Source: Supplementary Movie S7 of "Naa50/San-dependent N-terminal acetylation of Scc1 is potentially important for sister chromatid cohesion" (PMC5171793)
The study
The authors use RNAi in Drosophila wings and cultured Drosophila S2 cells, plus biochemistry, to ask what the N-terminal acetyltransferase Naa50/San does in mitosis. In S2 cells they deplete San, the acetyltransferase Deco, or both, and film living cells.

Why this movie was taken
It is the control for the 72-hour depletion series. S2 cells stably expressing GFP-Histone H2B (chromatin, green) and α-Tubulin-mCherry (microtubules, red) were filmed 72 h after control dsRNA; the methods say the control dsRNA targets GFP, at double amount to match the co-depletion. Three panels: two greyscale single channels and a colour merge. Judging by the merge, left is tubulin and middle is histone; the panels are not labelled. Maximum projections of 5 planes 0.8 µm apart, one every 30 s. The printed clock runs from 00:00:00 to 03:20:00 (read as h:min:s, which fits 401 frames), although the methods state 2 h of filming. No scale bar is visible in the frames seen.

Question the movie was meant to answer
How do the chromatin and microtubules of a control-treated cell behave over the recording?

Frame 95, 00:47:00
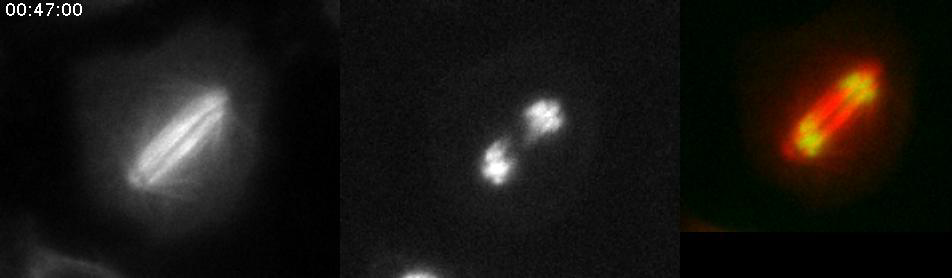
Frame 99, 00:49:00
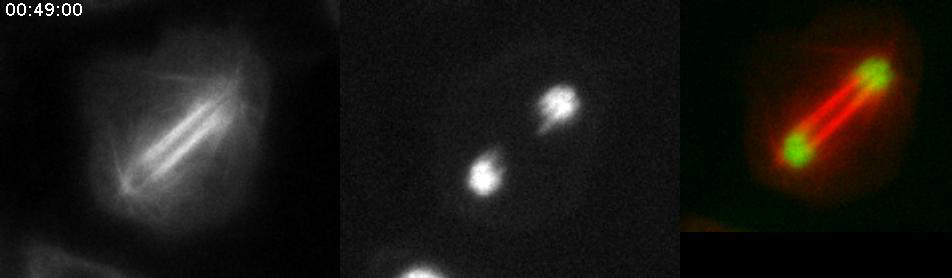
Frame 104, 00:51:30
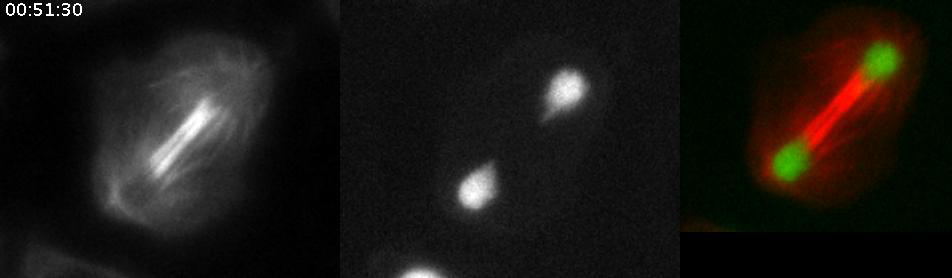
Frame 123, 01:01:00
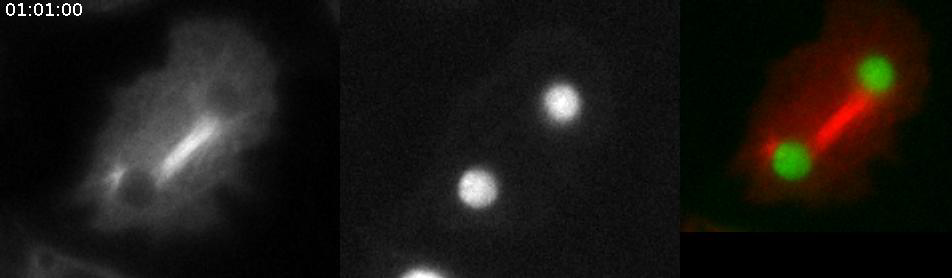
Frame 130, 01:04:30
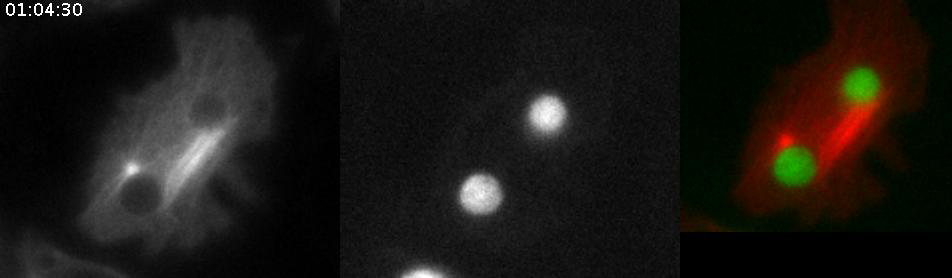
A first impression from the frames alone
A control cell segregates its chromosomes cleanly but ends with two nuclei in what looks like one cytoplasm. Seen: sister masses separate without a remaining bridge. The central spindle frays rather than compacting, the waist stalls while still wide, and from about frame 314 the two nuclei lie pressed together inside one tubulin outline for more than 40 min. Established: cytokinesis should follow anaphase, and cultured fly cells have a low baseline of binucleation. Inference: cytokinesis failed with no chromatin obstruction, in the film meant to show normal behaviour. If so, the film is a chromosome-segregation control but not a whole-division control. Without a membrane marker, overlapping daughters remain possible.

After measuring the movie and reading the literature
Control fly cell fails to split in two
In the film chosen as the normal control, one fly cell separates its chromosomes cleanly but shows no completed pinch and ends looking like one cell with two nuclei; the cause was not tested, though the sticky coating used to flatten the cells is already known to disturb this step.

What cannot be tested comes first: there is no membrane marker, no photobleaching and no coating-free or dark control. A shared cytoplasm is inferred from tubulin, and the cause is open.

Within those limits the first reader was right about this one cell. Its two chromatin masses part without a connecting strand, even when the display is stretched. What should follow is a furrow that squeezes the central spindle into a thin bridge with a midbody. The spindle does begin to compact, halving in width by frame 110, so "frays rather than compacting" is only partly right. It then loosens, and no midbody is seen. The waist stays at about 0.7-0.95 of the lobe width apart from two brief dips to 0.55 and 0.59, and the final outline is a smooth oval at 0.96-0.99. In control S11 the same measure falls to 0.29.

Could two daughters simply overlap? A one-sided notch at frames 195-240, a defocused nucleus at 270-300 and a third cell nearby make the middle of the film hard to read. By frames 330-401 these have cleared. Tubulin beside the nuclei shows no gap on either side (1.04-1.20, against 0.38 and 0.41 in S11), and the faint outline in the histone channel surrounds both nuclei. Against this, the gap test missed one side of S11 while it was furrowing (1.02), and the final nuclei lie so close that blur could hide a thin boundary. I put binucleation at about 88%.

Among four control films, one fails clearly, one is uncertain (S1 narrows, then loses focus) and two narrow to bridges but stop early. The deco and san cells filmed at 72 hours also end with two nuclei in one outline, but both had chromatin strands. So that ending did not separate depleted from control in the three 72-hour films seen.

The paper does not mention it in the passages and figures examined. Figure 3A is this cell, but ends at 54 minutes, and the scoring covers chromosomes only. Its conclusion about segregation stands.

The likeliest cause is mundane. PMC3080273, with equivalent reporters and the same concanavalin A concentration, warned that prolonged flattening can interfere with cytokinesis, advised imaging within two hours, and noted light sensitivity. Here cells sat on the coating for two hours before observation. That is a match, not a test: two controls furrowed, chance failure occurs (about 1% binucleate in Kc167 controls), and three early tubulin foci leave a centrosome fault possible. What is new is one more example of a recognised hazard. Binucleation scored against time on the coating, with and without light and with a membrane marker, would settle it.

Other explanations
About binucleation itself:
1. Two daughters, overlapping or joined by a hidden bridge: about 0.12. For: one-sided notch at frames 195-240, left nucleus out of focus at 270-300, shallow projection, and a gap test that can miss one side. Against: no gap on either side in 4 of 4 windows at frames 330-401, no line in the faint H2B-channel outline, no midbody seen.
About the cause, if it is binucleate (all untested):
2. Chance baseline failure: about 0.25. Controls in fly Kc167 cells average about 1% binucleate. One cell cannot exclude it; S8 and S9 end similarly but had chromatin strands and depletions of their own.
3. Extra centrosomes or an already polyploid cell: about 0.15. Three tubulin foci are visible in prometaphase (supplied frames 12-23). But the spindle became bipolar and nuclear areas resemble S11's.
4. Trapped chromatin: about 0.04. No bridge seen when the display is stretched; a strand outside the 3 um stack cannot be excluded.
5. Effect of GFP dsRNA: under 0.06; S11 and S13 are also control-RNAi cells and furrow, though the 72 h double dose was not used there as far as stated.

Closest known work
PMC3080273 (opened at keyword passages) is nearest: same kind of cell line, H2B-GFP/RFP-tubulin, same coating concentration; states that prolonged concanavalin A flattening can interfere with cytokinesis, and that light harms the cells. Differs: the passages read give no filmed binucleate example or rate. What is left as new is only one filmed example, in an unrelated paper's control, with an untested cause.
PMC528723 (opened): fly Kc167 controls about 1% binucleate; fixed cells.
PMC1762308 (opened): S2 cells with myosin light chain depleted and only a non-phosphorylatable form present do not contract; genetic cause rather than a control.
PMC1894651 (opened): fly cells fail cytokinesis after Pavarotti or Feo depletion, with a weak central spindle after Feo loss; again depletion.
PMC2928297 (not opened, abstract opening only): laser damage to chromosome tips blocks cytokinesis in PtK2 cells; different trigger.

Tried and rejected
A first waist measure with a low threshold and two-object segmentation failed once the nuclei touched and gave ratios above 1 in S13, where the daughters are poorly resolved, so it is not used there. A rewrite returned nothing; the final version splits touching nuclei and was checked on S11. The dips to 0.55 and 0.59 were not taken as a completed furrow because they track a notch or hole and are not sustained; they remain evidence against a simple no-furrow reading. The gap test gave no gap in late S8 and S9 and in S1 at frames 90-95, but its miss rate for overlapping separate cells was not measured. Polyploidy was not claimed from cell size because no pixel size is stated. No search found a measured binucleation rate for S2 cells on concanavalin A.

